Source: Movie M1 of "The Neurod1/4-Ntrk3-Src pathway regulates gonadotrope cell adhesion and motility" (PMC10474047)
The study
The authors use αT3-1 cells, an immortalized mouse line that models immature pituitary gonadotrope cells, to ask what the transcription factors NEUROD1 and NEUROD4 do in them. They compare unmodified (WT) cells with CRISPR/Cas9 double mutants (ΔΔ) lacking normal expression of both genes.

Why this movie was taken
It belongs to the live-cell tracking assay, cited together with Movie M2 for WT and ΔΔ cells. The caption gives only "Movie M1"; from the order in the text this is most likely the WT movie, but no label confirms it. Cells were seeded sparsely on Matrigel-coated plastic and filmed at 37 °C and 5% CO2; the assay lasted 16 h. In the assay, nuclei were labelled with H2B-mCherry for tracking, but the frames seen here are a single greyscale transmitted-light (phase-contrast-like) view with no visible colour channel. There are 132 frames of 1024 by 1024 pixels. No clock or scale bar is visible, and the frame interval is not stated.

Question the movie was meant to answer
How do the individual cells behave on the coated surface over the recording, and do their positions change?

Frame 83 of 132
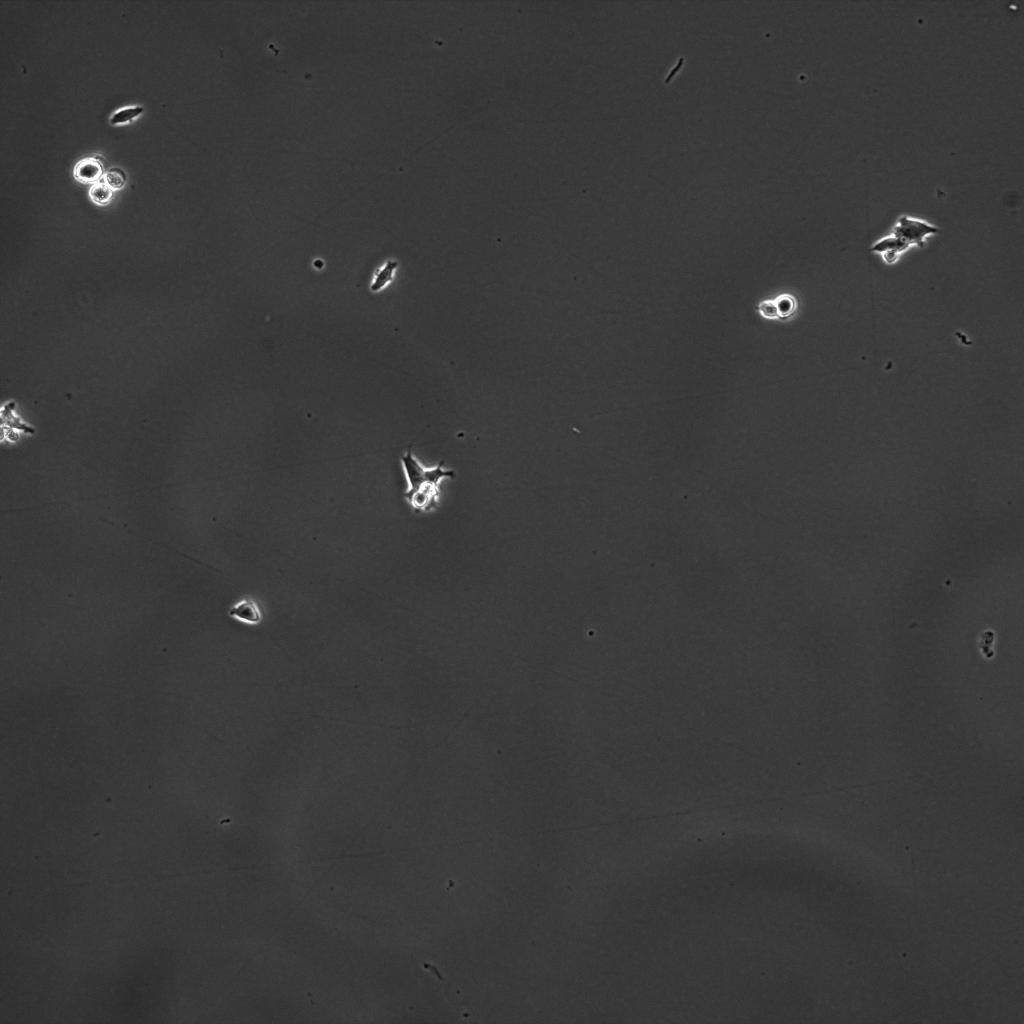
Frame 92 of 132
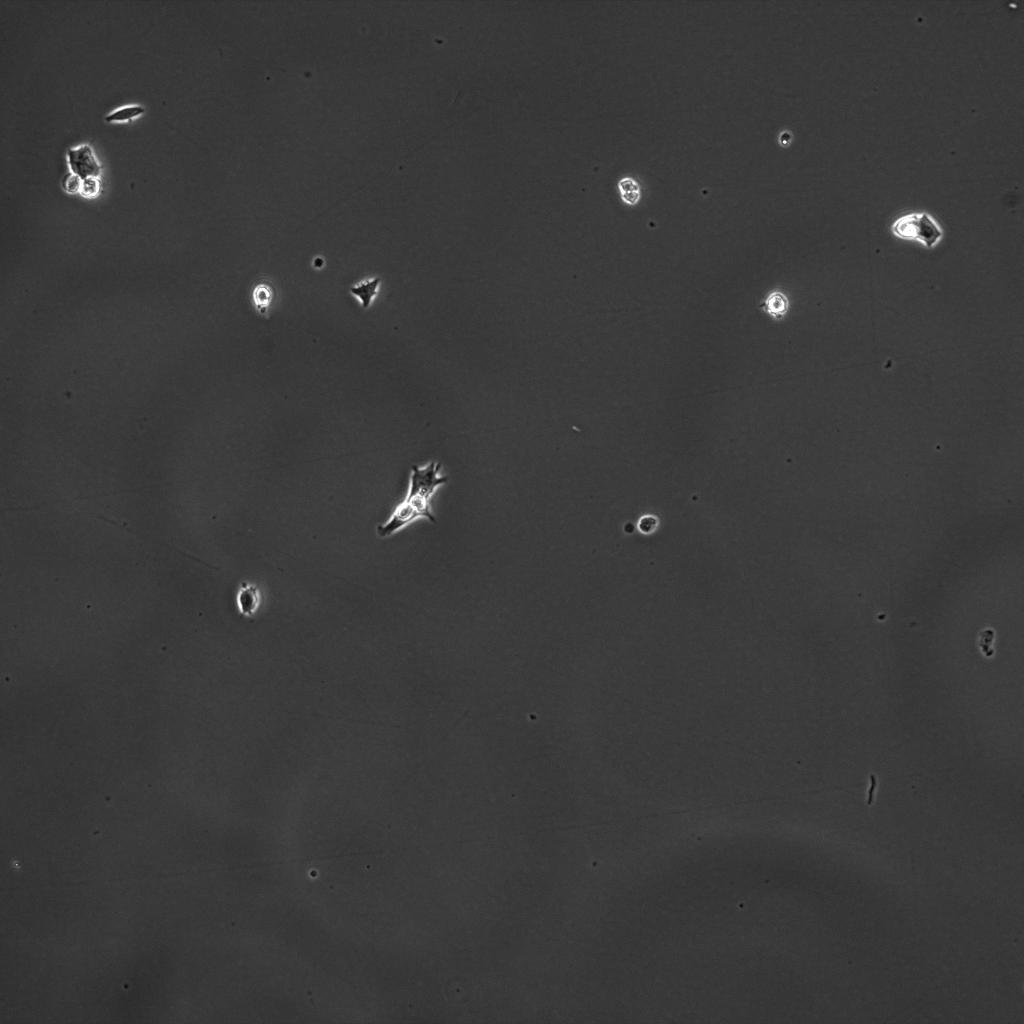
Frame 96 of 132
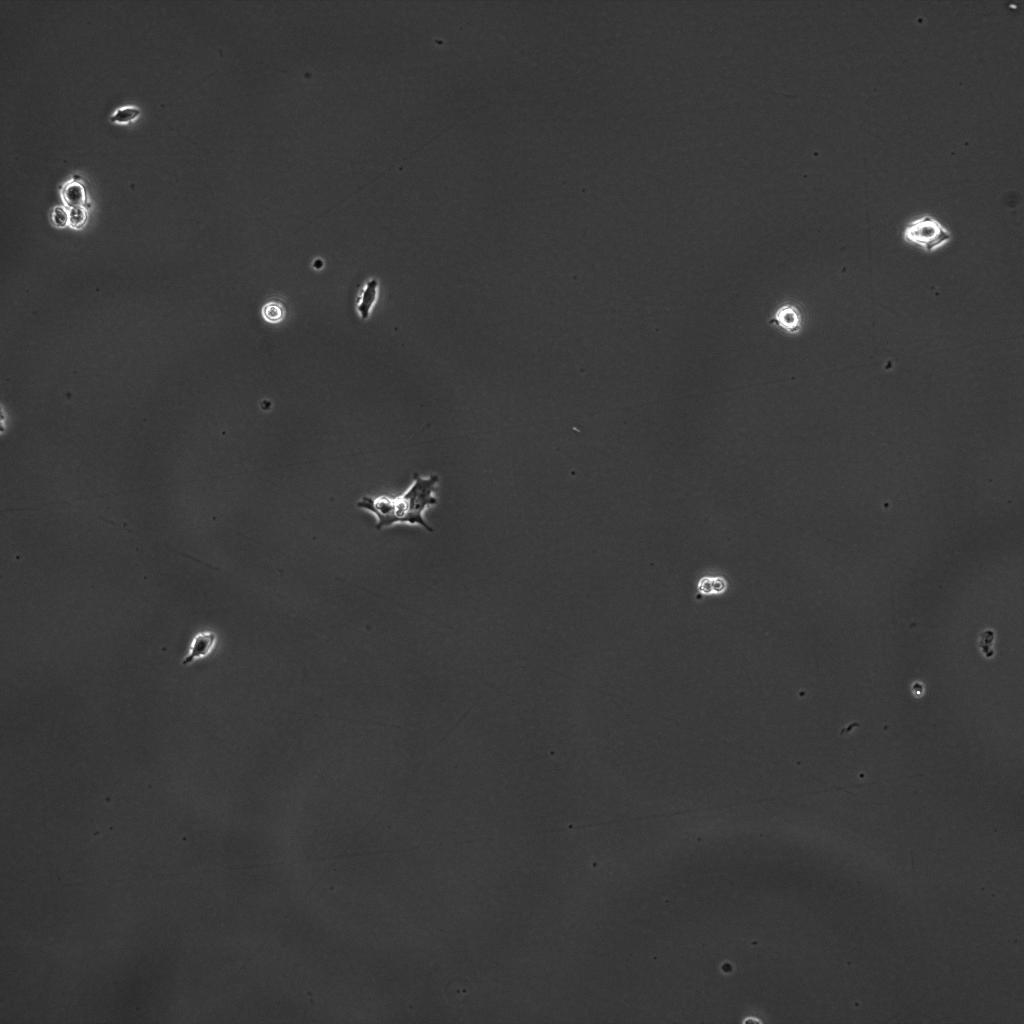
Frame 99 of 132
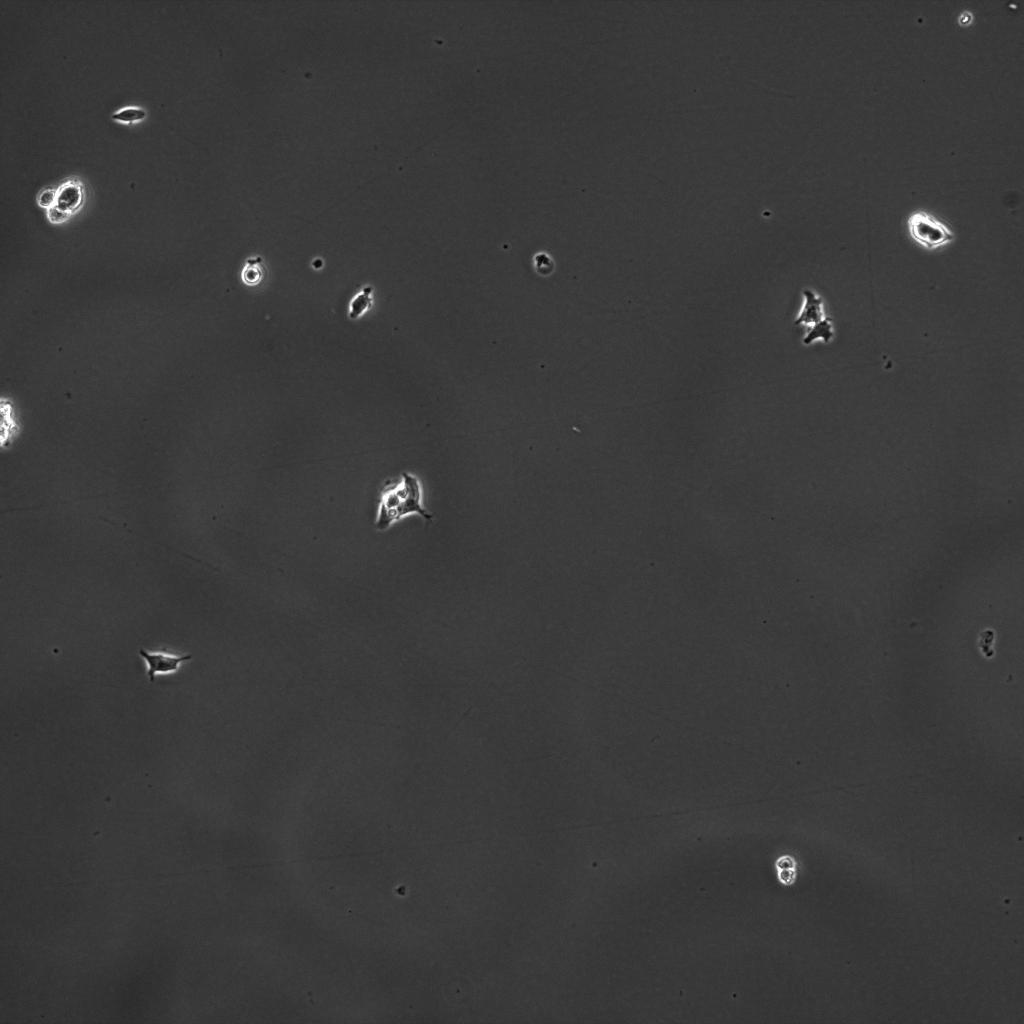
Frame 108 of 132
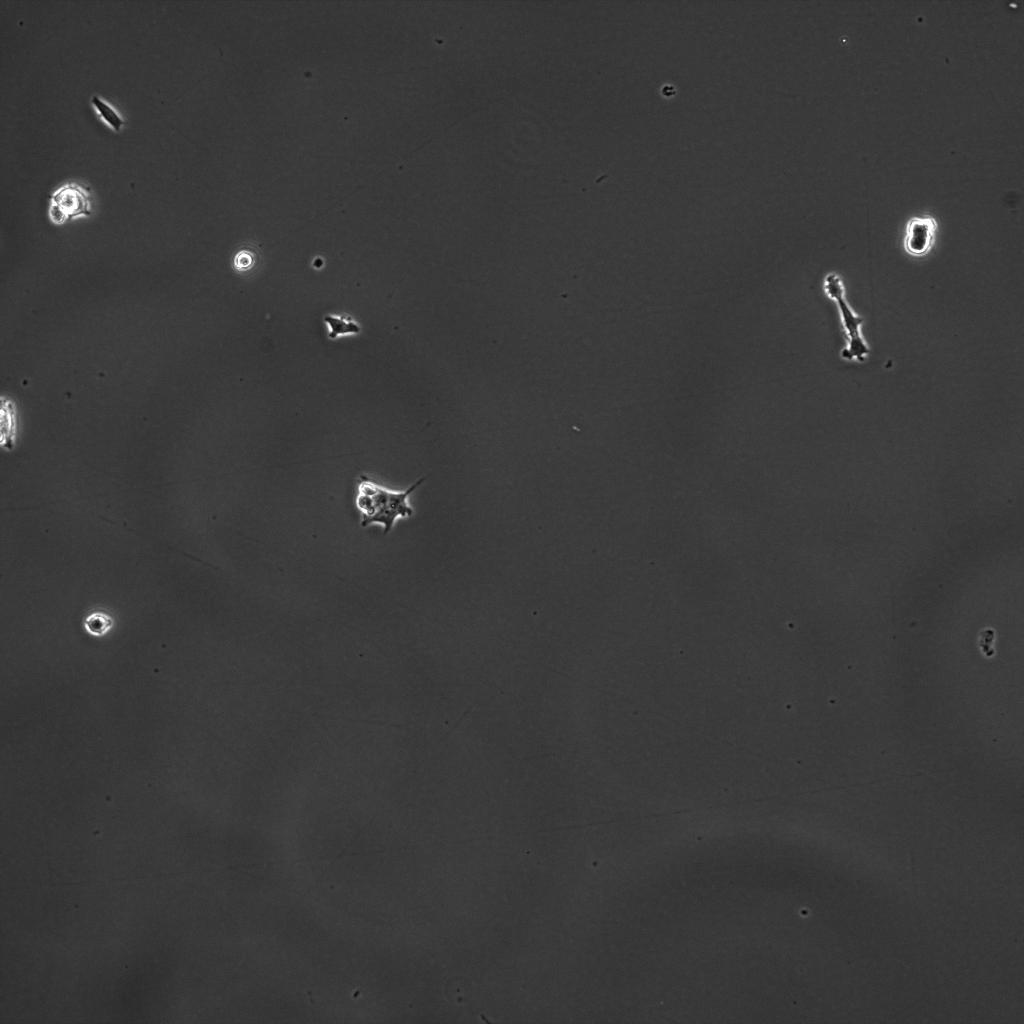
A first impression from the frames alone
Two cells become one bright sphere for about ten frames, then two cells again. Seen: two touching round bodies at frame 83, one strongly refractile round outline at frames 87 to 96, a many-cornered body at frame 98, a dumbbell with a thinning waist at frames 102 to 109, and two compact separate cells by frame 113. My notes favoured stacking. Two other histories fit. One is a transient cell-in-cell state followed by release. The other is unnoticed loss of one cell, then mitotic rounding of the other with traction-driven abscission; the bright sphere followed by a stretched dumbbell looks much like an ordinary late division. The earlier notes saw no partner leave, which weakens the loss-plus-division history. Each history changes how lineages and tracks here should be read.

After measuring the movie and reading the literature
A rounded cell briefly sits on its neighbour
In one movie, a crawling cell rounds up, drifts onto a smaller neighbour and shares one outline with it for about an hour; then the two spread, stretch apart and come out at the sizes they went in, so this looks like one cell resting on another and not like a late cell division.

The decisive test, two nuclei followed in the H2B-mCherry channel or a z-stack, could not be run, because only phase contrast was supplied.

The event itself is real, once. A crawling cell is spread at frame 79 and round at 80-82, drifts about 50 px per frame, and touches a small oval cell at 83. From 87 to 96 there is one compact bright body. At 97 it flattens; at 99-100 two abutting cells are visible; at 101-111 they stretch into a dumbbell; by 112 they are apart.

Stacking and release explains this best. The cells come out at the sizes they went in, about 815 and 1240 px before and 776-840 and 1191-1402 px afterwards. A division should give two similar products and needs one original cell to vanish; no departure is seen in full frames 84-92. In 6 of 10 merged frames a second contour lies outside the ring, and debris carried by the small cell stays outside to frame 96. Two measurements do not help: the merged area is close to that of one round cell, and the brightness is matched by lone spheres in M2. A brief cell-in-cell state therefore remains possible.

Similar behaviour occurs elsewhere. An upper-left pair in M1 alternates between a doublet and one bright outline. In M2 one pair gathers, rounds and later stretches apart (frames 1-27).

Why the crawler rounded is untested. Four isolated spheres in the two movies became two-lobed doublets; three could be followed and all three returned to one outline (M1 53-57; M2 34-37 and 79-83). Frames 84-85 of the event look similar, so a division begun and reversed on the neighbour is possible, at about 40%. Against it, the smaller ring is exactly the size of the small cell, stacked ordinary cells can look the same, and one M2 sphere never became a doublet.

The source paper reports motility only, in Figs 3, 6 and S4, and its rule of keeping only attached cells should drop this one. Doublets collapsing to one round cell (PMC5438690) and adhesion-dependent failure with later traction separation (PMC6702736) are known. What remains new is only the cell line. The stacking is ordinary; the returning doublets, three of three, are a small lead that the unseen nuclear channel would settle.

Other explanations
1) Transient cell-in-cell and release, about 8%. For: single outline, bright ring, merged area near one cell. Against: outer contour eccentric and broken, attached debris stays outside, about 70 min in total, no vacuole or crescent seen. Not excluded without z-stacks.
2) Unnoticed loss of one cell, then division of the other, about 5%. For: merged area and signal fit one cell; a cell could float off in a 7 min gap; a dumbbell looks like late division. Against: unequal products match the two original sizes; the spread area is about twice one cell; no doublet between 96 and 97; no departing cell in a check.
3) Failed division of the crawler, loss of the small cell, then late separation of the daughters (cytofission), about 2%. For: known in detached fibroblasts. Against: the same size and partner-loss arguments.
4) Focus or optical artefact: unlikely; nearby static debris keeps its look while the body changes shape.

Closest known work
Nearest opened: PMC5438690 (keyword passages). At a spheroid surface an anaphase cell's daughters rotate and become "a unique round cell"; failure is linked to neighbour contact or unstretched cells. Same: a doublet returning to one sphere. Differs: spheroids of HeLa, HEK293 and TSA/pc cells, with markers; here a sparse pituitary line without markers, and two unequal cells that later part.
PMC6702736 (keyword passages): detached BJ and BJ-LT fibroblasts stall before abscission; after re-adhesion most separate by traction, a minority become binucleate. Same: re-adhesion and a stretched bridge. Differs: here the stretched pair best fits two unrelated cells.
Abstract only: PMC3741384 (lobed cells in suspension), PMC10620154 (light-induced mitotic defects), entosis reviews PMC9102690 and PMC10907354.
What is left as new: only that this happens in αT3-1 cultures; no paper on stacking or failed division in this line was found.

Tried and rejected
Saturated pixels as a sign of stacking: not specific. Ring radius as proof of a half-size daughter: right ring at 85 equals the small cell, and the tool failed at 84 right and on the M2 frame 79 control. Merged area as a test of cell number: cannot tell one cell from two. Automatic doublet census: 34 candidates (13 in M1, 21 in M2), most of them shape changes, crowded cells or repeats of one cell; by eye only 4 were isolated spheres becoming doublets, and it did not return the crowded M2 frame 107 case at its true frame. Drifting cell lost at 86-87: not supported by a check and the later sizes. Several crops missed their target cells.

